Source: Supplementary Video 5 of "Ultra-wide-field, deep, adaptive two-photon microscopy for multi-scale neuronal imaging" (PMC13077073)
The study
The authors build a two-photon microscope with a very large field of view and test it in living mice by imaging neurons, dendrites, blood vessels and calcium activity in the cortex.

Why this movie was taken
It is part of the tests of calcium imaging in several separate cortical areas at once, at two acquisition rates; this is the faster one. The mouse is awake, head-fixed and able to move on an air-floating platform, with a 5 mm cranial window. Cortical neurons express a GCaMP6 calcium indicator (GCaMP6s under the Thy1 promoter, as described for this set of experiments); grey level is fluorescence, brighter when calcium rises. The frame is a 2 × 2 mosaic of four independent regions spanning both hemispheres; which panel is which region is not labelled. Each region is 500 × 500 µm (170 × 170 pixels, about 3 µm per pixel), at 250 µm depth. Acquisition 16.67 Hz; no clock or scale bar. Many successive frames in the file are duplicates, so its real time per frame is uncertain.

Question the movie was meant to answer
What calcium activity can be seen in neurons of four separate cortical regions recorded together at this rate, and can individual cells be followed over time?

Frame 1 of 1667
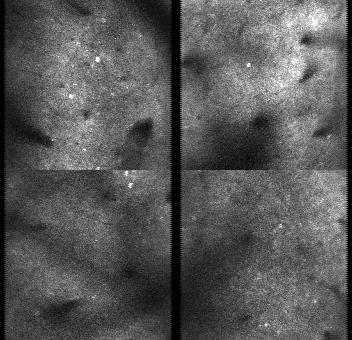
Four patches of awake mouse cortex, spread over both hemispheres, are being sampled together 250 µm down, a depth that usually lies in layer 2/3. In Thy1-GCaMP6 mice the labelled cells are mainly excitatory pyramidal neurons. When such a neuron fires, voltage-gated channels admit calcium, which binds GCaMP6s and brightens it. The signal rises over roughly a hundred milliseconds or more and decays over about a second, so a burst of spikes merges into one transient. The recording asks whether single cells can be followed through such transients in all four regions at once, while the animal is free to move.

At this moment most cell bodies are not distinguishable from the grainy neuropil, the mesh of dendrites and axons that supplies the diffuse glow. A few compact, soma-sized spots, about 10–15 µm across, stand out: two in the upper-left region, one in the upper-right and a close pair in the lower-left, with fainter points in the lower-right. They may be firing, or may simply hold high resting calcium or abundant indicator; one frame cannot tell. Blood vessels carry no indicator and absorb light, so the sharper dark patches are probably vessels crossing this plane, and the broad dim zones shadows of larger surface vessels.

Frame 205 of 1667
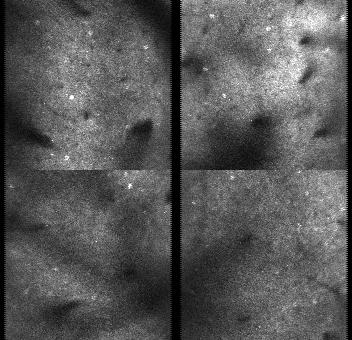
Individual neurons are switching in and out of calcium transients while the tissue around them stays put, which settles part of the earlier doubt: some bright somata were active, not just rich in indicator. In the upper-left region the upper of the two cells fell back into the neuropil soon after the start, as calcium was presumably pumped out and GCaMP6s released it. The upper-right cell faded too, later lit several times at the same spot, and has now faded once more, so one neuron can be followed through separate active periods. The vessel shadows hardly move for most of this stretch, so tissue motion is an unlikely cause.

The lower cell of the upper-left pair falls silent briefly near the start and then stays lit for long spells, while the lower-left pair stays visible, suggesting frequent firing or high baseline fluorescence.

Shortly before now, around frame 190, many neurons fire together. About twenty upper-left somata light at once and the neuropil brightens by roughly 8–12% in the upper-left and both lower regions, but hardly in the upper-right. Most of that glow is gone within about ten frames, leaving a few extra somata lit. Common input or arousal could drive such a burst, but behaviour is not shown. A newly bright soma low in the upper-left region looks ring-like, probably because GCaMP is excluded from its nucleus.

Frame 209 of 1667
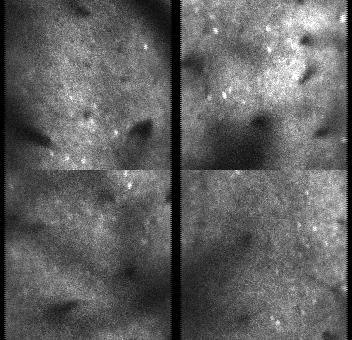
All four regions start to brighten together, so a state shared across both hemispheres is probably beginning. Within about three frames the neuropil rises by roughly 8% in the upper-left and upper-right regions, 10% in the lower-right and 13% in the lower-left. Calcium is probably climbing in many dendrites and axons at once, as when arousal or movement reaches wide areas of cortex; behaviour is not shown here, but in other awake mice walking bouts coincide with such widespread activity (PMC11136495).

The set of firing neurons turns over at the same moment. The bright left-of-centre soma in the upper-left region sinks toward the neuropil while others appear lower down; several upper-right somata brighten or appear, and in the lower-right region a new pair emerges near the bottom. The upper-left cell loses about half its signal in three frames, the usual pace of single-cell transients in this movie when the tissue is still, so calcium clearance is enough to explain it.

The vessels shift sideways by only about a micrometre. A thin oblique vessel in the lower-right region looks fainter, so a small depth shift may add to the turnover, but focus would not be expected to brighten four separate patches together. The bright lower-left pair and several upper-right cells persist, so these remain the most trackable.

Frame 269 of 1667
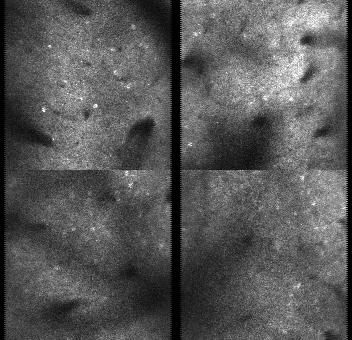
The four regions surge together and then subside together. Just after the previous frame the neuropil peaks at about 20–30% above its usual level in every patch, the lower-left as much as the upper-right, with many somata standing out. Much of the excess fades within some fifteen frames; a weaker shared glow continues, strongest in the upper-right region, and falls to the usual level in all four only just before now. Calcium probably rose together in many dendrites and axons under input common to both hemispheres.

A change in laser power or detection is unlikely, because the lasting glow is uneven between regions and only some somata light. Vessels in all regions meanwhile shift back and forth together by up to about 5 µm, which suggests that the mouse is moving, although behaviour is not shown. In other work, blood-related changes at the start of running average only about 1% in layer 2/3 of visual cortex (PMC12119086), far less than this rise.

In the upper-left region, a cell on the left flank stays lit through most of the interval and is now faint, while one to the right of centre flares, dims, flares again and is now dim. The left-of-centre cell that was so active before stays silent throughout. These cells keep their places, so single neurons can be followed, though tissue motion makes small brightness losses uncertain.

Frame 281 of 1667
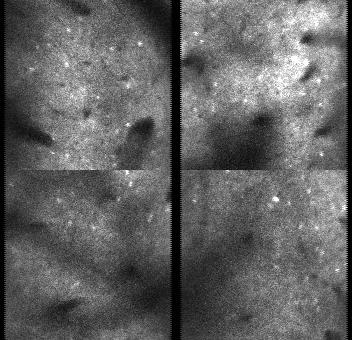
A second shared surge begins, so the dim state at frame 269 was a lull within a longer active period. After about six more quiet frames the neuropil climbs in all four regions, reaching roughly 10–15% above its usual level now, the lower-left as much as the upper-right, with separate somata appearing across the patches. Input common to both hemispheres probably depolarises many neurites again, while only some somata fire enough to stand out.

During the lull the tissue was still displaced by about 2 µm, yet the glow stood at its usual level. Displacement of that size therefore does not itself brighten the neuropil, and activity is the better explanation.

In the upper-left region, the two bright cells fade at different times, the left-flank one first; the central one lingers, then sinks into the neuropil. Meanwhile other cells light in sequence, one near the top and later one near the right edge. A lower-right soma appears abruptly and stays bright, as expected of a GCaMP6s transient outlasting its spikes, while the pair below it has faded early on. Small depth shifts may account for some of this turnover. The lower-left pair persists.

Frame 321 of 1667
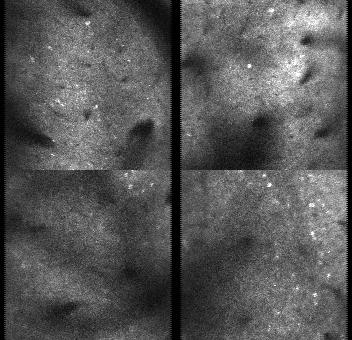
The surge runs on in all four regions and then ends almost everywhere at once. The upper-right glow climbs highest, to about 30% above its usual level near frame 310, and the lower-left reaches about 20%; both drop to their usual level or below within about ten frames. The lower-right region leaves last: it keeps some extra glow and many lit somata now, while the other patches have dimmed, which argues against a global signal loss. Shared drive probably ended, with local circuits letting go at different times.

While the mesh of neurites stays lit in the upper-right region, different somata take turns: a cluster above the centre, then other cells, then a few beside the deep vessel shadow. Input is probably sustained while individual neurons fire briefly.

The brain also moves: vessels in all regions shift together by up to about 13 µm near frame 307, roughly a cell width, and return, probably because the mouse moves, although behaviour is not shown. One upper-right soma near the centre is seen only when the tissue sits near its usual position, including now, so its blinking may reflect focus rather than firing. The neuropil drop is safer, because the patch was far brighter earlier at that same position.

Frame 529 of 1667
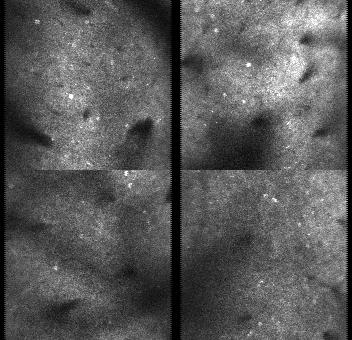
The cortex settles out of the shared state into sparse firing, and the surge leaves a dip behind it: the upper-right neuropil sits about 6–7% below its usual level until roughly frame 345 and then recovers. Activity there may have been briefly suppressed, or blood vessels dilated by the preceding activity may have absorbed more light. The many lower-right somata and the bright upper-left cells fade early, presumably because firing stopped and calcium was cleared.

Single neurons then take over. The central upper-right soma outlasts the surge, falls silent for about fifteen frames and then fires in long, repeated bouts, lit again now. The left-of-centre upper-left cell, silent through the surges, wakes from about frame 400 and is bright for most of the time since. Twice, around frames 475–481 and again just before now, about fifteen upper-left somata light together with the local neuropil, which rises by roughly 10%, more weakly with the lower-left and not with the upper-right. Late on, new cells appear beside the deep vessel shadow in the upper-right region, along with a close pair high in the lower-right.

The central upper-right soma blinks while nearby vessels hold their position, which weakens my suggestion that its blinking was only focus. The persistent lower-left cells argue against a global signal loss.

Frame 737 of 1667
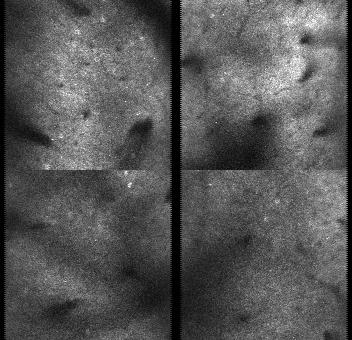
Firing stays sparse between brief local bursts, with no return of the four-region state. The upper-left region bursts most often. Around frame 556 some seventeen somata light with a neuropil rise of about 13%, joined by several lower-right cells, and smaller bursts follow near frames 628, 670 and 706. Just after the last of these, at frame 709, the upper-right region answers with its own flash: its neuropil rises about 12% with several somata and is back within some ten frames. Local input probably recruits neighbouring neurons briefly, and may pass between patches, though one such sequence cannot show it.

Single cells keep their own rhythm. The central upper-right soma, bright at first, relights strongly at the same spot near frames 607, 661 and 715, then goes dark. The left-of-centre upper-left cell fires in repeated bouts and is weak now. The close lower-right pair fades early and other cells there take brief turns.

Of the lower-left pair, the lower cell dims midway and recovers while the upper stays bright, so the pair need not act as a unit. A ring-like upper-left soma is faintly visible, as expected when the nucleus excludes GCaMP. The tissue hardly moves, so these flashes are better explained by calcium than by focus.

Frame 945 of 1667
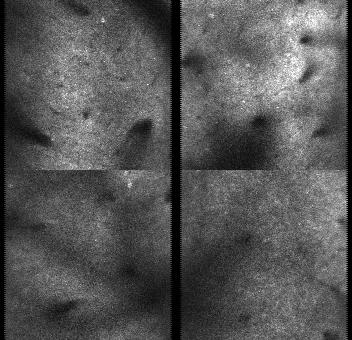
The upper-left region fires in a series of co-active bursts and then quietens. About fifteen somata light together almost at once, another burst near frame 811 lifts the local neuropil by about 17%, and a longer one follows around frames 847–856. The last is shared with the upper-right region, whose neuropil rises by roughly 10% with several somata at its start, while the lower-right barely changes. These local surges are short and come without tissue movement, so they are probably input to one or two patches rather than a state spanning all four. Between bursts smaller groups take turns: one soma low in the patch flares alone, and a pair higher up follows.

The central upper-right soma fires in many separate bouts through this stretch and is now faint at the same spot, as expected when calcium is cleared. Nearby vessels stay in place, favouring activity over movement. The left-of-centre upper-left cell is also lit repeatedly.

Now two weak somata stand out above the deep vessel shadow, and the lower-right region is almost silent. One soma near the top of the upper-left region stays detectable throughout, so its signal may be largely baseline fluorescence.

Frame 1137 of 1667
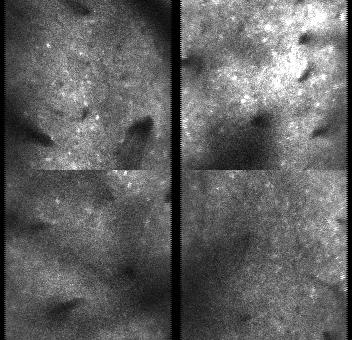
All four regions swing into a new shared surge, after a phase of local bursts. From about frame 1129 the neuropil rises in every patch, the lower-left first and most at nearly 25% while the upper-right is only about 5% up; the upper-right then climbs to about 20% by now, with many somata lit. Calcium probably rose in many neurites under input common to both hemispheres, but the patches join at different speeds, which argues against a gain change. Small tissue shifts begin with the surge, so the mouse may be moving, though behaviour is not shown.

Earlier, upper-left neurons burst together around frames 1066–1081, lifting their neuropil by about 14%, and a weaker event near frame 1093 brightens all four regions by roughly 10%. Several lower-right cells take turns.

The central upper-right soma is lit repeatedly and flares again as the surge begins, at frames 1129–1132, but no longer stands out now, while a cell just above the deep vessel shadow does: recruitment changes from moment to moment. The left-of-centre upper-left cell fades as the surge develops. The lower-left pair dims before the surge and brightens with it. Small focal shifts may contribute.

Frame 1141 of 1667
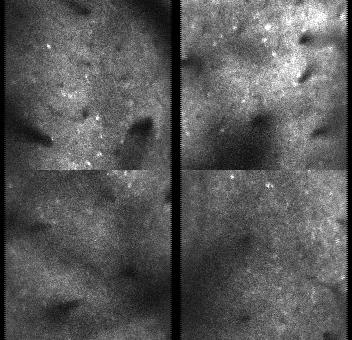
The shared surge dips in all four regions at once. The upper-right neuropil loses the most, about 14% of its brightness and almost all of its excess, while the lower-left falls by about 8% and the other two by 5–6%, so the input common to the patches probably paused. The upper-right zone beside the oblique vessel remains the brightest part of its patch. The soma just above the deep vessel shadow fades too, while two cells near the top stay lit and another, between them and the oblique vessel, now stands out.

Some neurons fire through the dip. In the lower-right region, a soma and a close pair at the top brighten clearly, and several cells light along the bottom of the upper-left region, while a lower-left soma fades. A uniform signal loss is therefore unlikely.

Vessel outlines stay nearly in place, which argues against a large shift. Single-cell transients in this movie lose about half their signal in three frames, so a neuropil fall this steep is fast for GCaMP6s; skipped recording time or a slight focal change could contribute.

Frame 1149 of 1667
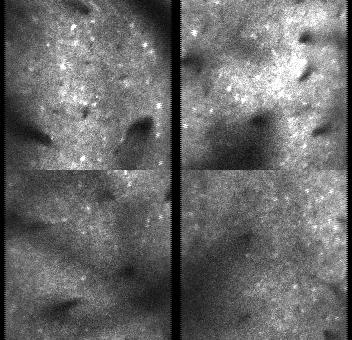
All four regions climb back into the shared surge, so the fall at frame 1141 was a brief dip, not the end of the drive. The upper-right and both lower regions lead, reaching nearly 20% above their usual level together by frame 1147; the upper-left follows about three frames later and now exceeds 20%, with some twenty-five somata lit along its top, middle and right flank. Calcium is probably rising again in many neurites under common input, which each patch joins at its own time. Arousal or movement may drive it, though behaviour is not shown.

In the upper-right region the glow is strongest from the oblique vessel toward the deep vessel shadow, and individual cells turn over within it: the soma above the deep shadow and the one near the oblique vessel flare and then fade, while a small cluster lights above the shadow and another soma appears near the left flank. The lower-right soma and close pair at the top fade early, while many cells on that region's right flank light, so firing moves between neurons even as the whole patch brightens.

The tissue shifts by a few micrometres late in the interval, so focus may add to the turnover of single cells, but not to a rise shared by all four patches.

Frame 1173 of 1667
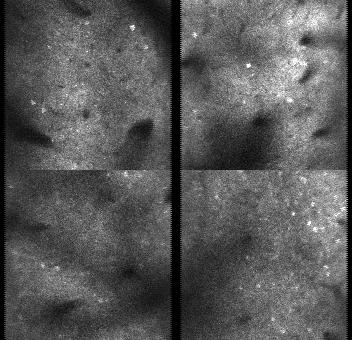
The upper-right and upper-left regions reach their peak together, about 28% and 23% above their usual glow near frame 1156, and then return to it by now. The lower regions keep a different schedule: both fall back earlier, by about frame 1162, but the lower-right then rebounds to roughly 17% above usual at frame 1168, with many somata lit on its right flank and still bright now. Common input or arousal probably starts the surge, while each patch ends it in its own time; behaviour is not shown.

In the upper-left region, a column of somata left of centre lights near the peak, then a group along the bottom edge, before most fade. One cell high on the right flank now shines alone. The upper-right glow dims progressively, brightest beside the oblique vessel, as calcium is probably cleared from its neurites.

The central upper-right soma returns from about frame 1162, while the surge is still strong, and outlasts it, so its firing is not simply tied to the neuropil. Another stands out between the oblique vessel and deep shadow. Vessels in all four regions shift together by about 6–8 µm near frame 1159 and swing back, so focus may alter individual cells, but is unlikely to explain the broad, graded fall.

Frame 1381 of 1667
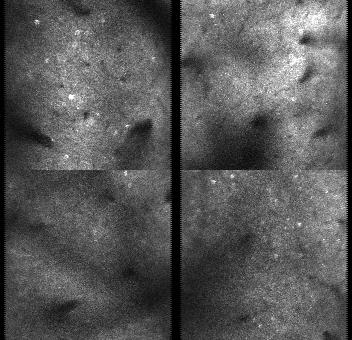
The population leaves the shared state and stays in sparse firing for the whole interval. At first the upper-left neuropil drops about 8% below its usual level and the upper-right about 5%, then both recover over tens of frames, while the lower regions do not dip. This resembles the dip after the first surges: activity may be suppressed, or dilated vessels may absorb more light. Lower-right cells again fade last, after a further brief group event near frame 1207. The long-tracked lower-left pair stays visible, arguing against lost signal.

Individual cells take turns, many of them repeatedly. The left-of-centre upper-left soma, largely silent during the surge, now fires in many separate bouts and still shines. A right-flank upper-left cell flares at about frames 1189, 1207 and 1231. In the lower-right region, one soma near the top lights again and again. The central upper-right soma stays bright for some fifty frames after the surge, fires again briefly and is then mostly silent, while the cell between the oblique vessel and deep shadow returns and fades. These returns to fixed spots in still tissue suggest repeated bursts.

Several upper-left somata are now lit with little change in the neuropil. The glow that remains beside the oblique vessel in the upper-right region is at its usual level, so it is probably baseline fluorescence and steady background activity.

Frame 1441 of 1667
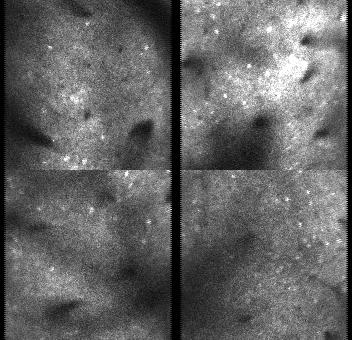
Sparse firing continues for most of the interval and then a new shared surge begins. Small upper-left groups light together near frames 1390–1399, and around frame 1429 several upper-left somata fire with local neuropil that rises about 12%, the lower-left rising with it, while the upper-right stays near its usual level. By now the lower-left glow is about 25% above usual, the upper-right 20% and the lower-right 13%, with many somata lit in each; the upper-left rises by only about 4%. The lower-left is ahead from the first frames, as it was at the start of the previous surge. Such uneven joining argues against a gain change and suggests common input that each patch takes up differently.

In the upper-right region the glow is strongest beside the oblique vessel, where part of it rides on the baseline. The central soma flares just before the rise and stays lit through it; it also flared as the surge at frame 1129 began, so it may be among the first cells recruited. Lower-right cells light mainly on the right flank. Meanwhile most upper-left somata fade, leaving a group along the bottom.

Vessels have barely moved, by about a micrometre, so this rise cannot be put down to displacement. Arousal or movement may drive the regions together, but behaviour is not shown.

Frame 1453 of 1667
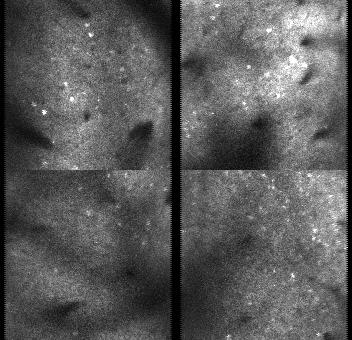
The upper-right and lower-left regions come out of the surge while the lower-right stays in it, so the patches enter roughly together but do not leave in step. From about 20% and 25% above their usual glow, the upper-right and lower-left fall to within about 5% of it now, probably as shared drive wanes and calcium is cleared from their neurites. The lower-right keeps about 11–17% extra glow throughout, with more somata lit, especially on its upper right flank. This argues against a global signal loss.

As the upper-right glow recedes, two somata beside the oblique vessel stand out more sharply, so some of that brightness came from cell bodies. The central soma dims mid-decline but is still detectable; a neighbour to its left flares only briefly.

The upper-left region, which hardly joined the surge in its neuropil, quietens and then many of its somata light together: a pair near the top, one right of centre and several on the left flank. The right-of-centre and bottom-edge cells soon fade, while several left-side cells stay lit.

Vessels in all regions drift together by about 3–5 µm over this stretch, so the mouse may be moving and focus could affect single cells.

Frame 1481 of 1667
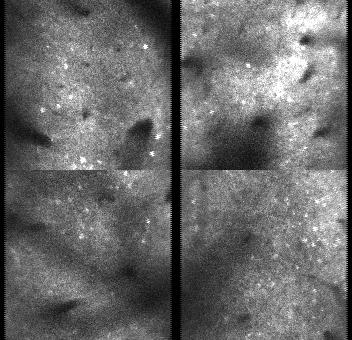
The population first completes its descent into a lull, then all four regions reactivate within a few frames. The upper-right neuropil keeps dimming and its two somata beside the oblique vessel sink away, probably as calcium is cleared; the lower-right again loses its extra glow last. Near frame 1477 every patch then brightens together, and by about frame 1480 the glow stands 17–21% above usual in the upper-left, upper-right and lower-left and about 27% in the lower-right. So steep and wide a rise suggests common input or arousal reaching both hemispheres, though behaviour is not shown. The vessels move by no more than about 2 µm as it happens, so displacement is an unlikely cause.

Single cells join this rise in their own order. In the upper-left region, a right-flank cell fires alone during the lull, fades and returns. The left-of-centre soma flares again in the lull and goes quiet as a bottom-edge group lights with the local neuropil; two right-edge cells follow. Lower-left central somata and the lower-right flank light with their regions. The central upper-right soma outlasts the decline, weakens just before the rebound and is bright again now, while the two cells beside the oblique vessel are no longer distinct within the glow.

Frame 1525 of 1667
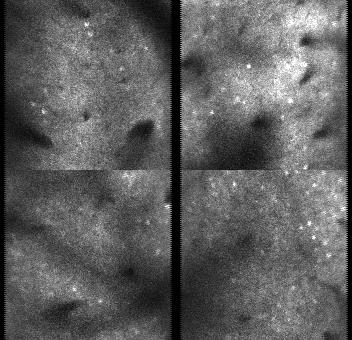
All four regions hold a sustained surge and then drift down, each peaking at its own time. The upper-left peaks first, near frame 1483–1486, with more than twenty-five somata lit and glow about 24% above usual; the lower-left and upper-right follow at about 25% near frames 1486–1489. The lower-right fades a little and then reaches a second peak of about 27% at frame 1507, when some thirty of its somata are lit. By now the upper-left is back at its usual level while the other three keep about 10–15% extra. Shared drive is probably waning unevenly while calcium is cleared.

In the upper-right region, a small patch left of centre and a soma left of the deep vessel shadow light near the peak and soon fade. The cell between the oblique vessel and deep shadow shines steadily and is still lit; one just above the shadow fades only at the end. The central soma weakens near the peak, returns, weakens and is bright now, suggesting repeated bursts.

The upper-left bottom-edge group fades, relights together and fades again, as expected of cells sharing input. The left-flank and right-flank cells stay lit almost throughout and dim only late, while the left-of-centre cell is silent. The central lower-left somata go quiet midway. Lower-right firing moves from its flank through cells lower down, then back toward the top and flank.

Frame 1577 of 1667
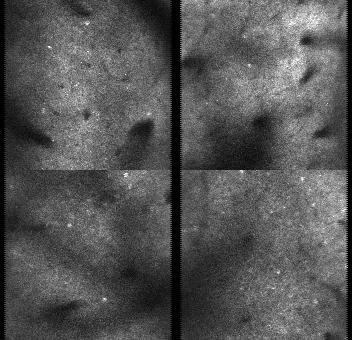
The upper-right region renews its surge and then leaves it, so the waning drive I inferred at frame 1525 was only a pause there. Its neuropil holds a plateau about 20–25% above usual until about frame 1555, then collapses within some twenty frames to about 10% below usual. The lower-left keeps about 10–15% extra glow and the lower-right 6–15% over the same plateau, and both decline more gently; the upper-left stays within a few per cent of normal. The shared state is therefore ending in all regions, with the deepest rebound in the upper-right, where firing may be suppressed or dilated vessels may absorb more light. The lower-right again leaves last, still slightly bright now.

Lower-right neurons fall silent as the upper-right glow rises, even when the tissue is back in place, then many relight during its late phase, arguing against a gain change. In the upper-left region, the bottom-edge group flares only briefly; later, left-flank and right-of-centre somata light together before most fade. A cluster near the top of the lower-left region joins late, and one of its cells is still lit.

The brain is displaced by about 8–9 µm and returns three times, near frames 1534, 1543 and 1555, so the mouse is probably moving, and the central upper-right soma's disappearance and return may partly reflect focus.

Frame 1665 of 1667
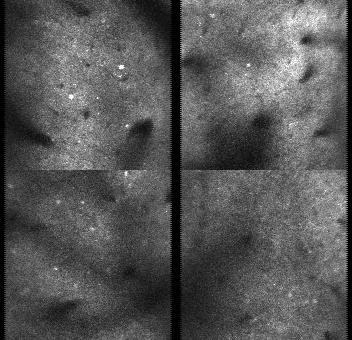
The population stays out of the shared surges and fires sparsely, in brief and partly repeated episodes. The upper-right neuropil climbs slowly from about 10% below usual back toward its normal level, as its suppression or the extra blood presumably wears off. In the upper-left region, the left-of-centre soma flares near frame 1591 together with one cell right of centre and one near the bottom edge. It lights again toward the end, and by now a second right-of-centre cell has just flared with it. This is a different neuron, about 30 µm from the first, so the left-of-centre cell has had two different partners, and each coincidence could be chance.

The central upper-right soma is silent for about twenty frames after the surge and then fires in repeated bouts at the same spot while nearby vessels stay almost fixed, so calcium transients explain this blinking better than focus, and its firing needs no surge. A cluster near the top of the lower-left region turns over, and most of it is dim now as cells elsewhere in that patch light up.

Lower-right somata fade early and stay mostly silent, while cells elsewhere still light, which argues against global signal loss. So individual cells can be followed through separate transients in different regions, although small focal shifts still limit certainty.

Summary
Pyramidal neurons in four patches of awake cortex switch between sparse, local firing and surges shared by all four patches. Spikes admit calcium, GCaMP6s binds it and brightens, and the glow fades as calcium is cleared. Somata report individual cells, while neuropil reports pooled dendrites and axons.

After a brief burst near frame 190, three shared active periods stand out: about frames 208–316 (with a lull near 268–274), 1129–1174 (with a dip at 1141) and 1438–1570 (with a lull near 1474). In each, the neuropil rises by roughly 20–30% in most patches within a few frames. Tissue movement accompanies each period, by up to about 13 µm. Between them firing is sparse and the tissue is nearly still, with brief upper-left bursts that sometimes spread to one other patch (475, 556, 811, 850). The upper-right glow dips up to 10% below usual after surges, and the upper-left can dip too (1180).

Arousal or movement probably drives the shared periods, but behaviour is not shown. Times are frame numbers. Single-cell transients lose half their signal in about three frames, which at 16.67 Hz would be faster than the 0.36–0.65 s reported for Thy1-GCaMP6s mice (PMC4177405), so real time per frame remains uncertain.

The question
The movie answers this largely. It shows transients in single somata, local bursts and surges common to four regions recorded together. The neuropil signals of the regions rise and fall together (correlations about 0.6–0.85), and the slower recording of the same areas shows joint surges too.

The rise is probably neural. The glow was at its usual level while the tissue was still displaced (268–274), and the surges near 1441 and 1480 began with only 1–2 µm of movement. Regions differ in size and timing of the rise, which a gain change would not produce.

Some cells can be followed. The central upper-right soma is lit at frames 1, 321, 1441 and 1665 but not at 1141; the left-of-centre upper-left soma is lit at frame 1 and again at 1665. During movement, shifts of up to about a cell width and probable depth changes can mimic or hide firing. Exact spike timing cannot be judged.

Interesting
The regions do not enter or leave surges in step. The lower-left is ahead at three starts (208, 1129, 1438), though at 1147 and 1477 it is not clearly first; the lower-right is last to dim (322, 1171, 1453). A common arousal signal acting on different local circuits could explain this. Confidence is moderate for the order and low for the cause. Recording locomotion and pupil size, with lagged correlations at the full frame rate, would help.

Individual neurons prefer different states. The left-of-centre upper-left cell is lit in about 58% of quiet frames but 14% of surge frames with the tissue near its usual position, whereas a left-flank neighbour shows about 2% and 66%. The shared state may silence some cells while recruiting others. Confidence is moderate, because a depth shift during movement could hide the first cell. A second, activity-independent label or depth tracking would test this.

The dips after surges could be suppressed firing or light absorbed by dilated vessels, which is known to affect two-photon signals (PMC12119086). Confidence is low. Repeating the recording with an activity-independent fluorophore would separate them.

